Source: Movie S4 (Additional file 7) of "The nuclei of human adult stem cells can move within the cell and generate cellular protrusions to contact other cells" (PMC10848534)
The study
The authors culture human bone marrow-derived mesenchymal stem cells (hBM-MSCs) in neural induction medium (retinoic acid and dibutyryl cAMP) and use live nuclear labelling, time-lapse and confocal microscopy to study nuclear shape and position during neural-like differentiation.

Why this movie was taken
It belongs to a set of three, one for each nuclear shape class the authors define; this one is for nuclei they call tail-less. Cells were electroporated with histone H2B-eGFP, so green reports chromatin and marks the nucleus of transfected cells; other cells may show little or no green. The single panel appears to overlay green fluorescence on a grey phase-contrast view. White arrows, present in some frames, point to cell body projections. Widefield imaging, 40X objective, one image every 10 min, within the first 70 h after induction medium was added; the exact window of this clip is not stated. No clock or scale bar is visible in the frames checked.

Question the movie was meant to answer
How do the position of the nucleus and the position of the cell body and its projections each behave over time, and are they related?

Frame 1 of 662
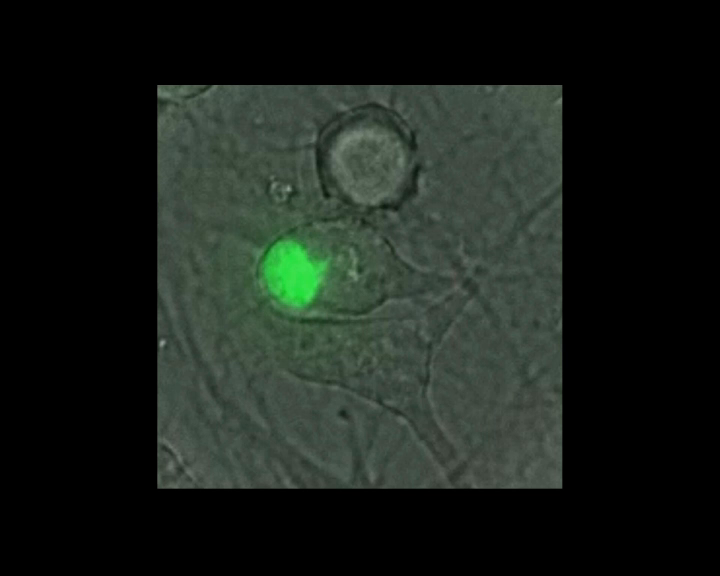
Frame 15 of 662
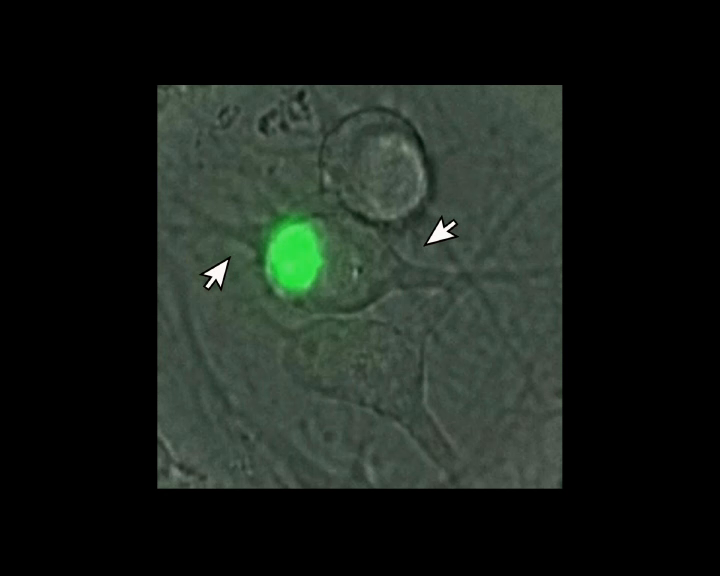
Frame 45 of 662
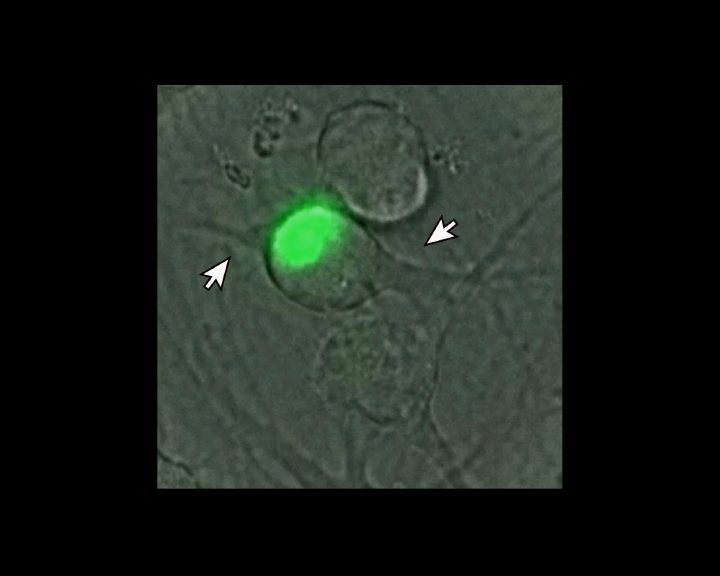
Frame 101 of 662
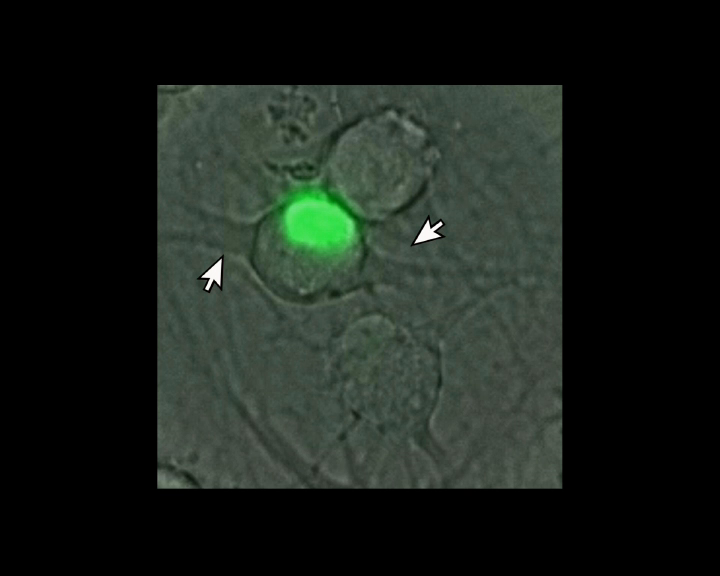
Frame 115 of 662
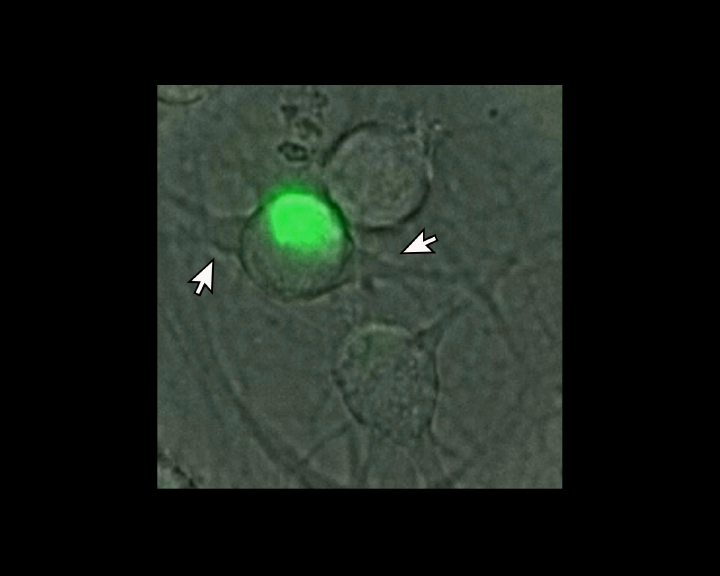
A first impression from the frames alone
The nucleus orbits more than one and a half times beneath the cortex in one prevailing sense while the projections keep their directions. Seen: chromatin lies on the originally blunt side (1), the rounded neighbour's side (95), the main projection's side (339), the lower cell's side (433), back at the blunt side (489), then neighbour side (546), projection side (595) and lower-cell side (640-659). The only clear backtrack is near 189-207. Strands remain on both sides throughout. Inference: this is an orbit with a persistent direction, more than eccentric wobble or oscillation between processes. The background asks whether nucleus and projections are related but does not predict a directed orbit. Cause unknown: motors on the nuclear envelope, cortical flow, or the body slipping between its attachments.

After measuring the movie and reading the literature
Off-centre nucleus circles a rounded, tethered stem cell
In three of three tracked rounded human stem cells the off-centre nucleus made one to more than two net turns around the cell edge, and in one of the two cells where it could be tested, granules in the cytoplasm turned with the nucleus for the last 4.5 hours.

Missing tests come first. There is no surface marker, no inhibitor, no unselected cells, and I did not open the uninduced control movie. Cause is therefore untested. A wider claim that contents turn with the nucleus failed in one of the two cells where it could be tested.

The reader's observation holds. The movie has 106 distinct images at 10 min. The nucleus travels 607 degrees clockwise on screen, 1.69 turns in about 17.5 h, with one retreat of about 40 degrees and a slow stretch to about frame 265. Strands outside the body keep their directions.

The interpretation needs narrowing. 'Nucleus orbits while projections stay' suggests that the nucleus alone moves. In the last 4.5 h, interior texture with the nucleus masked turns at about the nuclear rate at three lags, and a granule cluster goes round opposite the nucleus. The evidence is not uniform: granule angles are noisy at the end, scatter in images 58-74, and the earlier interior signal is weak or slower than the nucleus. The rim stays near zero at the shortest lag but is unresolved later, so whole-body turning is not excluded. Fixed projections, the source paper's argument against rotation, do not settle whether contents rotate.

Among five other movies, two show circuits: S5, 401 degrees clockwise, and S7, 837 counterclockwise over a window I chose. After it, the S7 nucleus stays beside a neighbour for about 10 h. S6, S3 and S2, seen by eye only, show none. In S5 a vacuole stays in place while the nucleus passes, and interior texture does not follow. S7 contents cannot be tested because of the dish grid line.

In all three tracked cells the net angle is about three times what an undirected walk with the same hourly rms would give. This supports persistence but is inferred from author-selected movies. Long stays beside neighbours in S4 and S7 fit the authors' contact idea as a brake; passage along empty sides speaks against it as the main driver.

The paper pictures the circuits (Figs S3A, S3B, 4), but I found no direction, turn number or persistence in its text. The nearest opened paper, PMC12387757, reports nuclear rotation with cytoplasmic circulation at about 50 degrees per hour in spread Caco-2 cells, always clockwise, and cites rotation in either sense in MDCK cells. What is left as new is the measured circling in rounded MSC-derived cells and a two-cell contrast in cytoplasmic coupling. A membrane bead plus a cytoplasmic marker would decide between circulation and whole-body turning.

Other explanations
(1) Whole-body rotation with the surface slipping past adhesive strands. For: contents turn with the nucleus late in S4, and fixed strands do not exclude it. Against: rim near 0 deg at lag 1, though strand roots and the phase halo pin that signal; S5 contents do not turn. About 25% for S4, under 10% for S5. (2) Granules pushed passively to the opposite side by a travelling nucleus. For: antipodal place, noisy tracking. Against: texture matches the nuclear shift at three lags. About 20%. (3) Undirected wandering plus selection of striking movies. For: author-chosen movies, one sense each in only three cells, stalls. Against: net angles about 3 times the random-walk rms. About 20%. (4) Contact with neighbours (the authors' view). For: the nucleus lingers beside the upper cell in S4 (frames ~95-265) and beside a neighbour for about 10 h in S7. Against: it also passes sides without a neighbour and leaves. About 15% as main driver, higher as a brake. (5) Drift or editing: excluded as the cause by the fixed outer ring. Rivals overlap.

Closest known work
PMC12387757 (opened in passages), the nearest: isolated Caco-2 nuclei rotate about 50 deg/h with cytoplasm circulating the same way, for over 8 h, by dorsal actomyosin; beads on the dorsal membrane turn too. Same: rate (47 deg/h here in the later S4), duration, cytoplasm turning with the nucleus in late S4. Different: flat spread epithelial cells, always clockwise; here the nucleus travels round the edge of rounded MSCs, in either sense, and not always with the cytoplasm. It cites MDCK cells in 3D whose nuclei and whole cells rotate either way, so either sense is not new (that paper not opened). PMC9712539 (opened in passages): same group; nuclei move within induced MSCs; passages returned mention no rotation direction. PMC3972233 (abstract only): oscillating glioma nuclei. PMC6237597 (abstract only): rotating nuclei in Caco-2 monolayers. Left as new: the measured circuits in rounded MSC-derived cells, and the coupled/uncoupled contrast from two cells.

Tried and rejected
Repeated frames collapsed to 106 images; drift rejected by the static outer ring. First green threshold lost the nucleus at frame 565; replaced by body-centred tracking. S7 interior test unusable: the dish grid line under the cell dominates the texture; its peaks (-1/-3/-5 deg against nucleus -5.1/-10.3/-15.3) would otherwise count against full co-rotation. S7 outlines are unsteady (area 4,241-8,300 px), so its steps are noisy. Common handedness rejected: 2 clockwise, 1 counterclockwise; mirroring between movies unknown. S6 rocking not counted as a circuit. Surface rotation untestable without a fiducial.

